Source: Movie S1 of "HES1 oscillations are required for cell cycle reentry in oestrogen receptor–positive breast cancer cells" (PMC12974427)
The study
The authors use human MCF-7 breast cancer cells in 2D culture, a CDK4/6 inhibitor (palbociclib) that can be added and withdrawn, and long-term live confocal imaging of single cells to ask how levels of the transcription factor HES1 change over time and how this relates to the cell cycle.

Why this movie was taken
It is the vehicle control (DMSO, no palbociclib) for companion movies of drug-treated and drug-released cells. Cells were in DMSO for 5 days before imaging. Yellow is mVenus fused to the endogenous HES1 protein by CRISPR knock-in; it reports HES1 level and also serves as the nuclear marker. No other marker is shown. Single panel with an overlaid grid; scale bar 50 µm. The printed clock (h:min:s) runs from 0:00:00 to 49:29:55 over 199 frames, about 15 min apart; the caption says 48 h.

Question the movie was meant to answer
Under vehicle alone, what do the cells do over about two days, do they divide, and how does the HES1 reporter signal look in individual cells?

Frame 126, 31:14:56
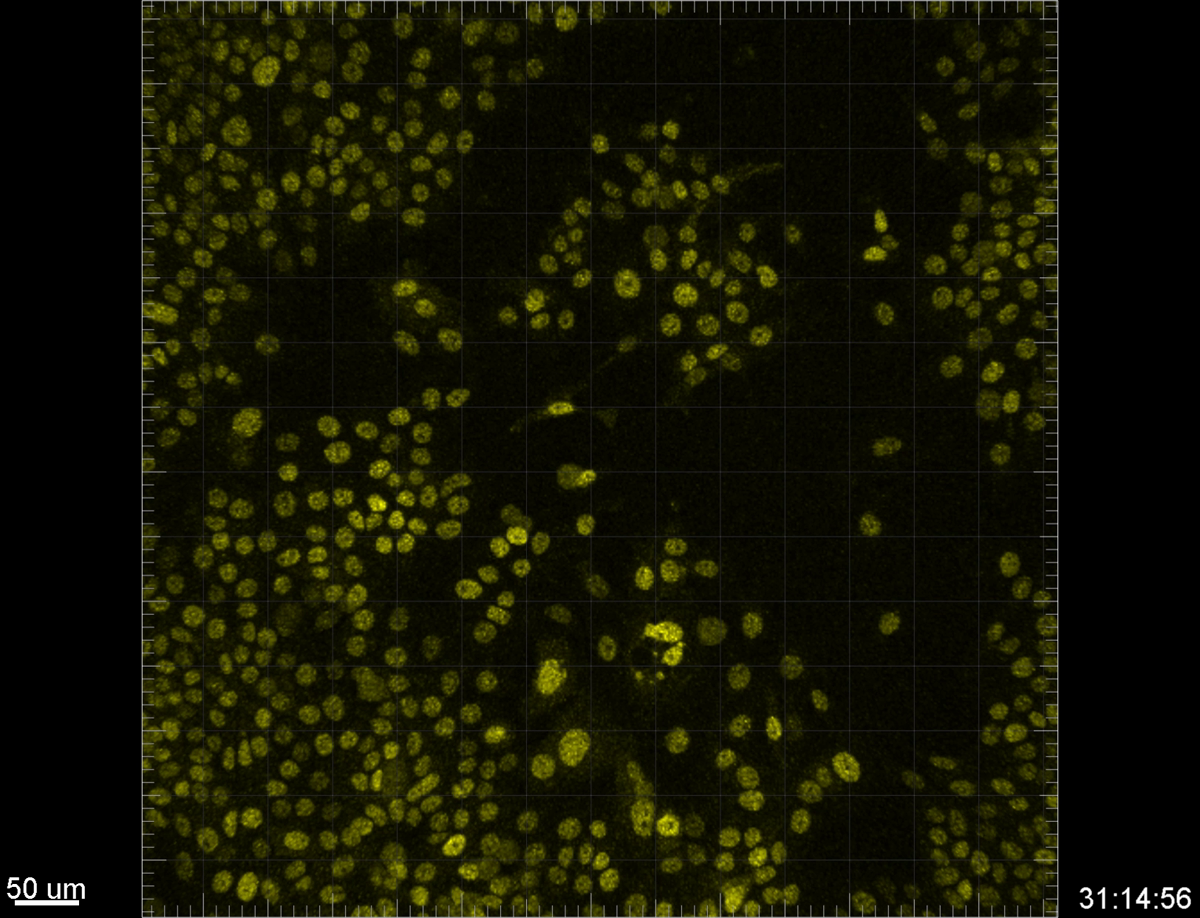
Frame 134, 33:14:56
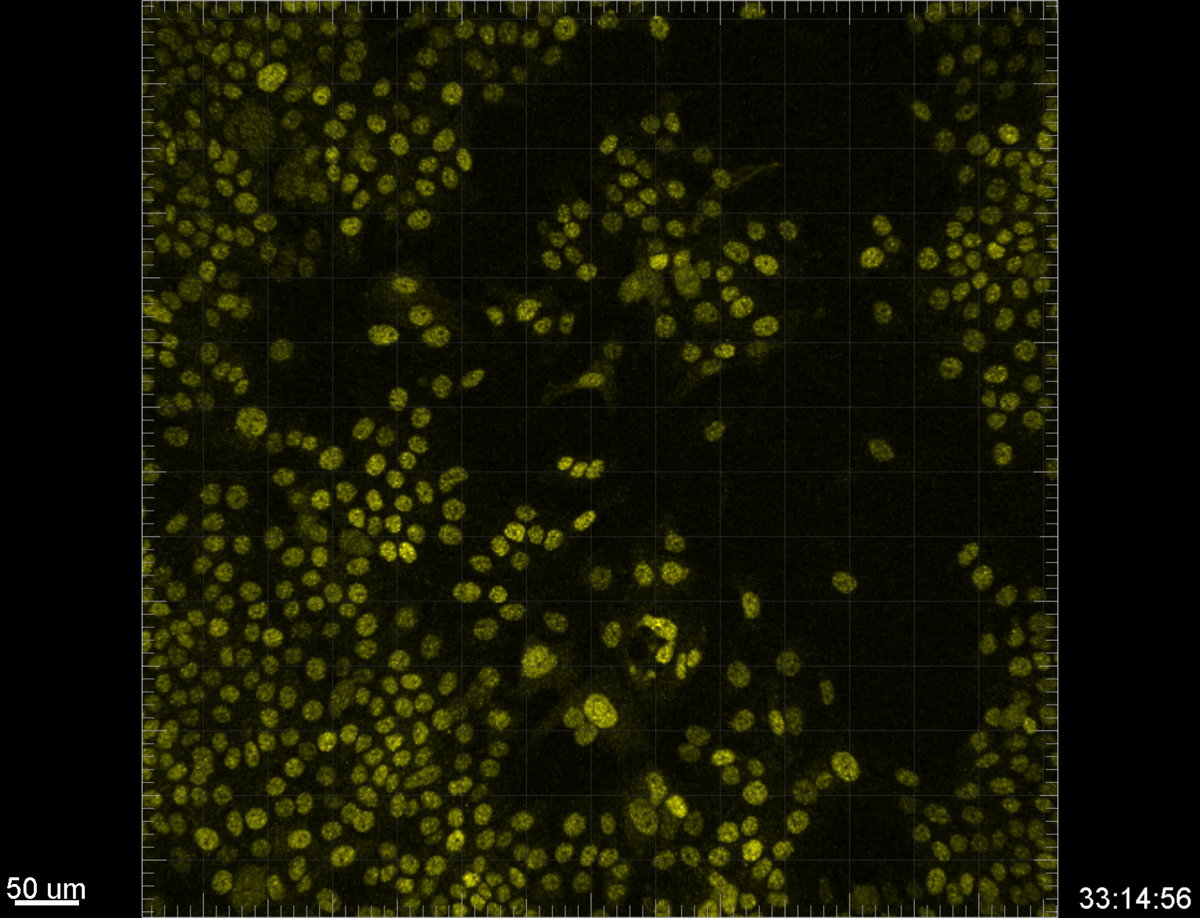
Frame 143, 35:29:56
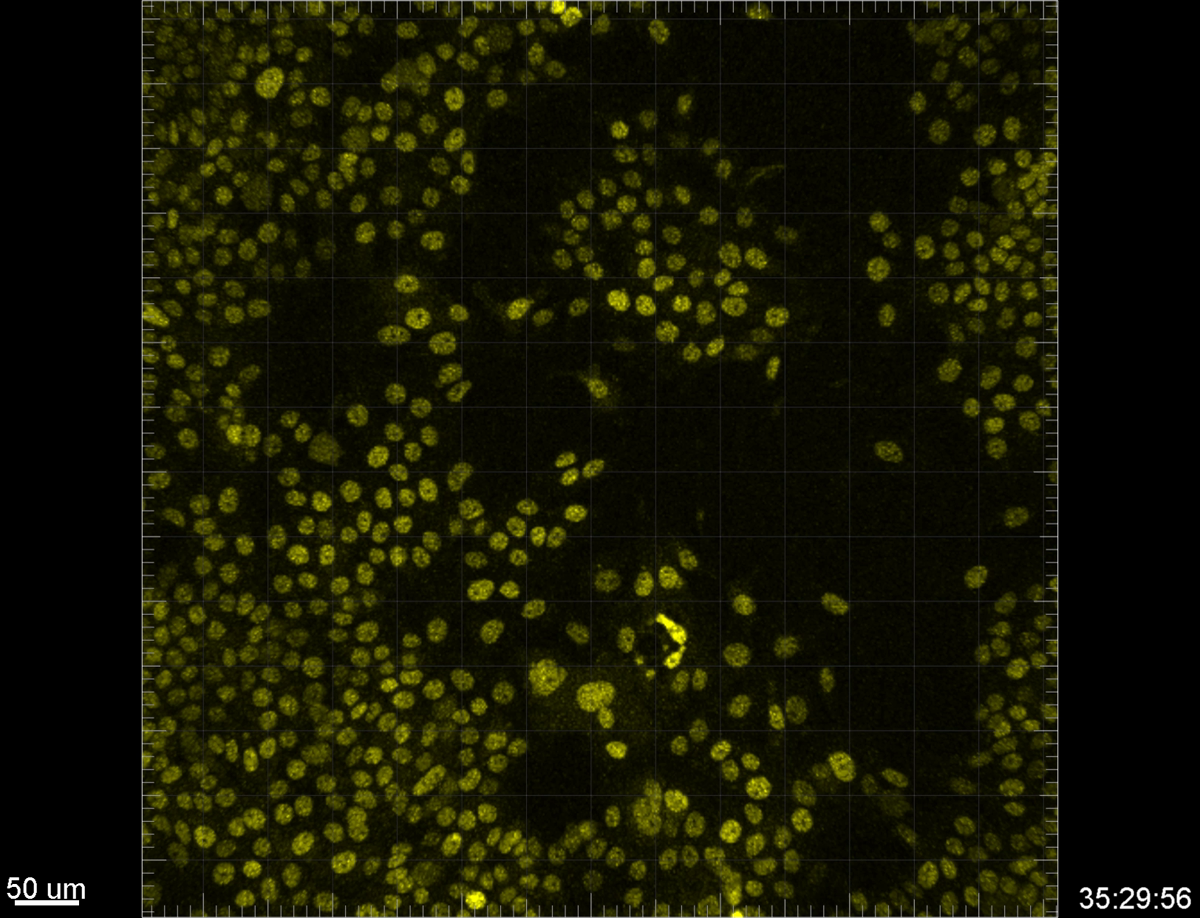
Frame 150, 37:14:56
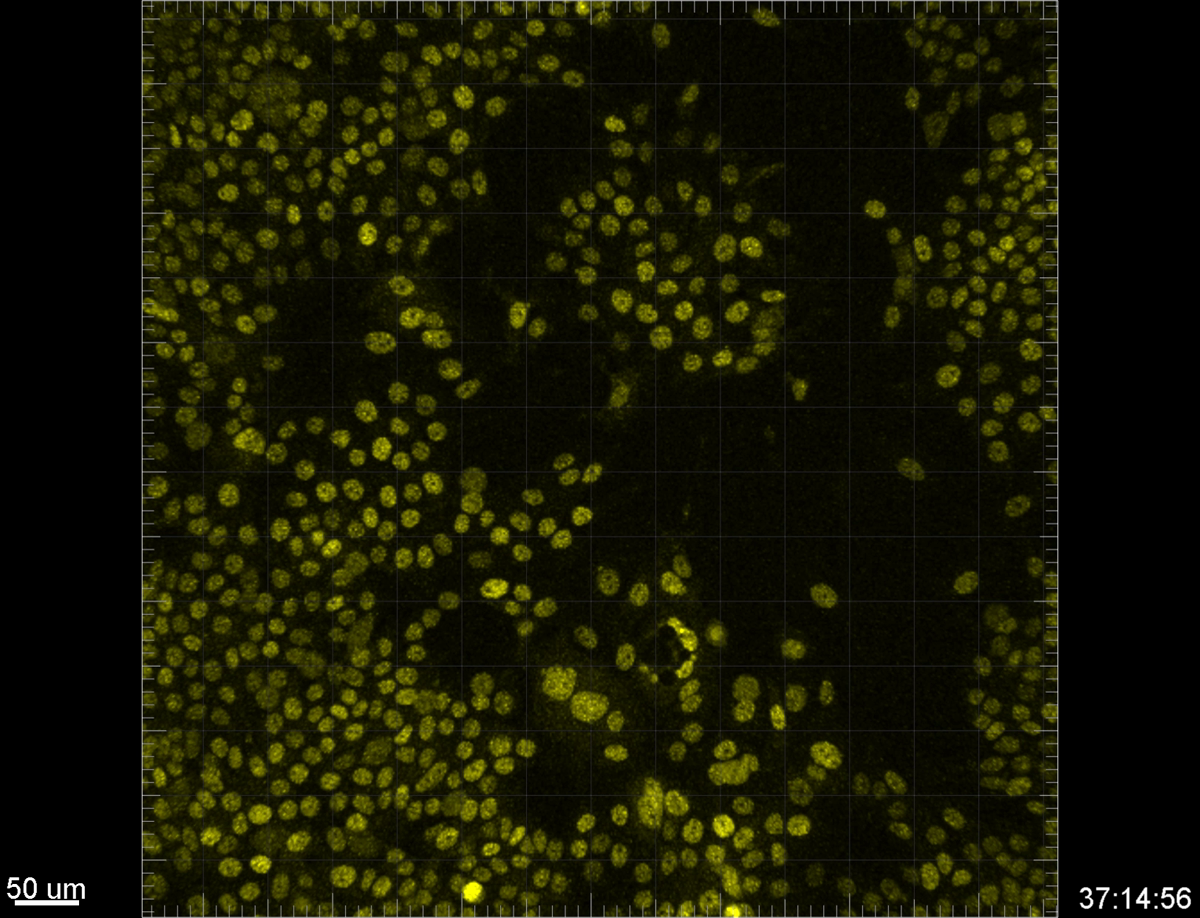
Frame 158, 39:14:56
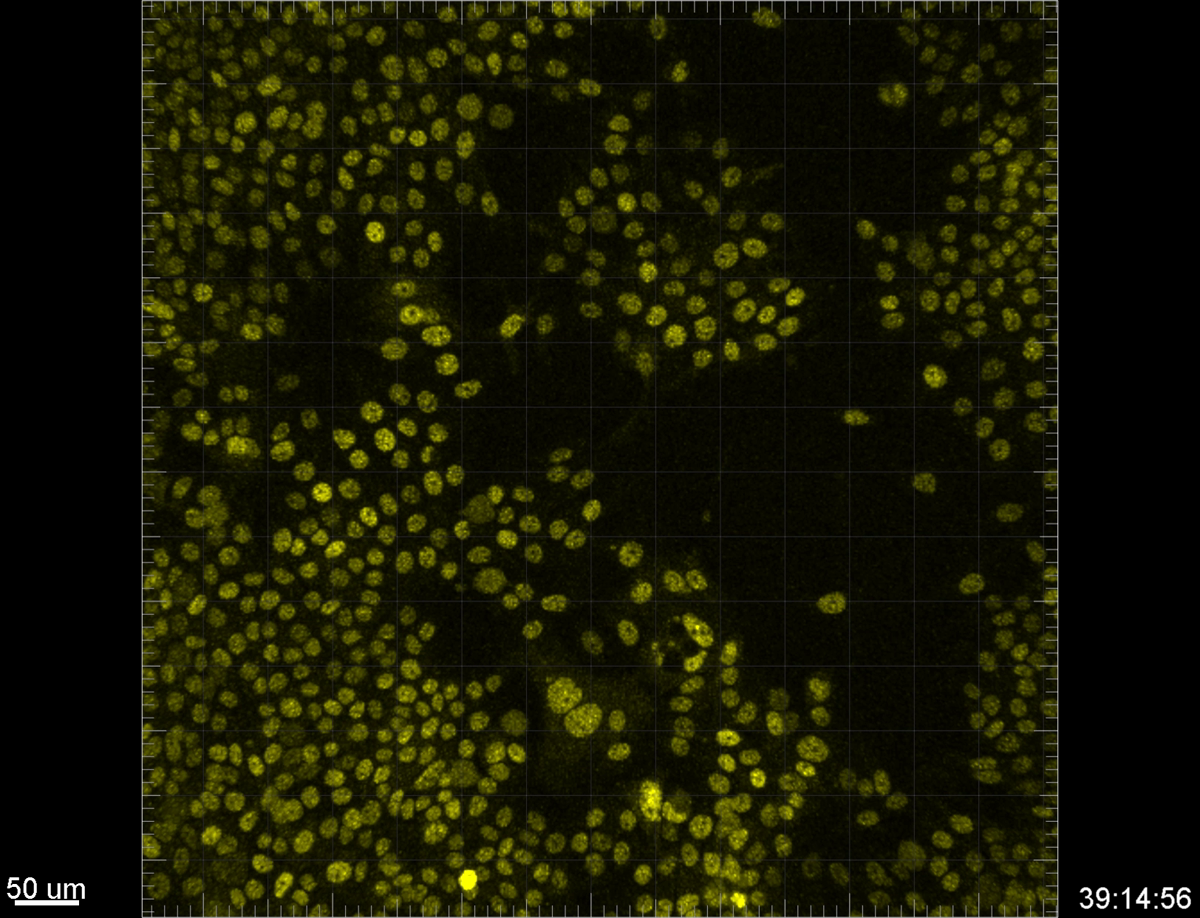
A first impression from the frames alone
Two giant nuclei far apart for many hours come together and stay in contact for the last 10 h. Seen: the giants lie tens of micrometres apart from about 24 to 33 h, apparently widest near 33:45. They close most of the gap by about 36:45 and touch from about 38 h inside a shared faint HES1 haze. Inference: fast convergence after long separation could be cell fusion, regression of an intercellular bridge long after incomplete cytokinesis, or nuclear recentring in one very large binucleate cell. Late bridge regression or fusion would be a route to binucleate cells that a static image cannot show. Two migrating giant cells merely abutting is the simple alternative.

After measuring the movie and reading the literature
Giant sister nuclei reunite 20 hours after division
In one untreated breast cancer cell (one event), a giant with two nuclei divides into two large one-nucleus daughters whose nuclei end up about 70 micrometres apart, and about 20 hours later their faint cytoplasmic glows join and the nuclei come back together, probably, though not provably without a membrane marker, remaking a two-nucleus cell.

The first reader saw two giant nuclei come together late in the control movie. That is real, but it is the second half of a longer story. It is one event, and no membrane, midbody or DNA marker is present, so joining of the cytoplasm is inferred.

At the start the two nuclei lie in contact, about 20-25 µm between centres, for 13 hours. At frame 53 both release their HES1 signal within one frame interval into a single cytoplasm. The cell rounds up, cleaves at about frame 60 and yields two giant nuclei. So a binucleate cell entered one mitosis and gave two large daughters. A small nucleus beside one leaves a third product possible.

The sisters part. Their nuclei are 31 µm apart at frame 66 and 71-73 µm at 136-138. In much of frames 111-124 the strip between them is close to background, and a dark strip separates two halos again at 136-138.

From frame 139 the strip is as bright as the halos and remains so, while the nuclei have moved only 3 µm. They then travel from 72 to 30 µm in 2.25 h and stay together for the rest of the movie. Haze first and nuclei second is the order expected if two cells become one. One caution is serious: haze also bridged the gap briefly at 104-105, 125, 131 and 135, once with an equally large step, and then parted. Only persistence distinguishes 139.

A second test helps. The ratio of the two HES1 signals varied by 4% in the original binucleate, 12% while apart and 5-6% after joining; no bright neighbouring pair among 461 in that period was as steady. Correlation between the nuclei did not discriminate, and mean levels had converged earlier.

I infer that sisters rejoined about 20 h after cleavage (0.75). Whether a hidden bridge regressed or separated cells fused is untested; overlap in a maximum projection remains possible.

The paper's searched text, supplement text and all six main figures do not report it. The kind is known. Nearest, human mammary cells with chromatin bridges become binucleate 4.6-12 h after anaphase, strings persisting to 21.3 h; MCF-7 pairs fuse, rarely without stress; daughters re-coalesce in engineered cells. What is left as new is one undrugged lineage going from binucleate to separate sisters and back, unusually late. No repeat was found in a sparse look at two other movies.

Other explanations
1. ABUTTING OR OVERLAPPING CELLS, no merger (0.2). For: projection, no membrane marker, earlier transient haze contacts as strong as the 139 step. Against: only the 139 join persists, no seam is visible, the nuclei then travel over 40 µm in 2.25 h and stay together, and their HES1 ratio steadies. 
2. ONE BINUCLEATE CELL THROUGHOUT, nuclei re-centring (0.05). For: the ancestor was binucleate; haze between them at 104-105 was as bright as the halos, so continuity up to about frame 110 is not excluded. Against: visible cleavage, strip near background at 112-124 and dark strip at 136-138, unsteady ratio while apart. A thread below detection is the bridge reading. 
3. UNRELATED GIANTS FUSING (<0.05). Both trace to one mitosis at 53-63. Caveat: a smaller nucleus beside B at 62-63 could be a third product. 
4. NEIGHBOUR'S MITOSIS as trigger or source of haze. A small cell touching B divides at about 131-135 and explains part of the 134-135 rise; the gap is dark again at 136-138. Its daughters sit in B's halo; whether they share it is unknown. 
5. IMAGE ARTEFACT. Neighbours do not shift at 138-139; no repeated frames.

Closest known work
Nearest: PMC3343085 (opened): human mammary epithelial cells with telomere dysfunction or bleomycin; chromatin bridges cause furrow regression 4.6-12.0 h after anaphase, strings still present at 21.3 h. Same: late rejoining of sisters into a binucleate. Left as new: a binucleate giant ancestor, no drug, about 20 h, sister nuclei 70 µm apart, no bridge marker; one event. 
PMC6721694 (opened): MCF-7 cell pairs fuse after heat (average 46.9 min), spontaneously in about 0.4%; cytokinesis-failure and fusion polyploids then divide bipolar or multipolar; cites irradiated HeLa sisters retracted into binucleates (Hurwitz & Tolmach 1969; Sasaki & Hayashi 1979) and Shi & King 2005, none opened by me. Differs: not the full sequence in the passages read. 
PMC13047055 (opened): daughter re-coalescence in mouse ES cells with oversized chromosomes. 
PMC9957731 (opened): ovarian giant-cell organoids; membranes between cells dissolve and nuclei fuse; here nuclei stay separate. 
PMC5438690 (opened): binucleates by failed cytokinesis in spheroids. Not opened: PMC5355243, PMC4910772.

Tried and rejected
Equal HES1 levels as fusion test: rejected, levels had converged about 5 h before joining. Correlation of the two nuclei: the 0.98-0.99 of a check came from four segmentation failures, discarded; fixed discs give rho 0.52-0.80 or 0.42-0.58 with the smaller disc against 0.32-0.46 while apart, and 17-55% of control pairs reach 0.5: weak. Ratio steadiness: first control used unequal discs; repeated with equal discs and bright nuclei only, still favours joining, but control nuclei are smaller, so edge jitter inflates their CV, and control pairs are not independent; the giants' own apart period (CV 0.12) is the better control. The single-frame haze step as proof: rejected, because a step of the same size at 124-125 reversed. A check gave no output and the control tracking in a check failed; replaced by checks. A check's haze path after 136 used a lost track; replaced by a check. A chromatin thread was looked for at 60-148 and not seen, but HES1 need not label one.

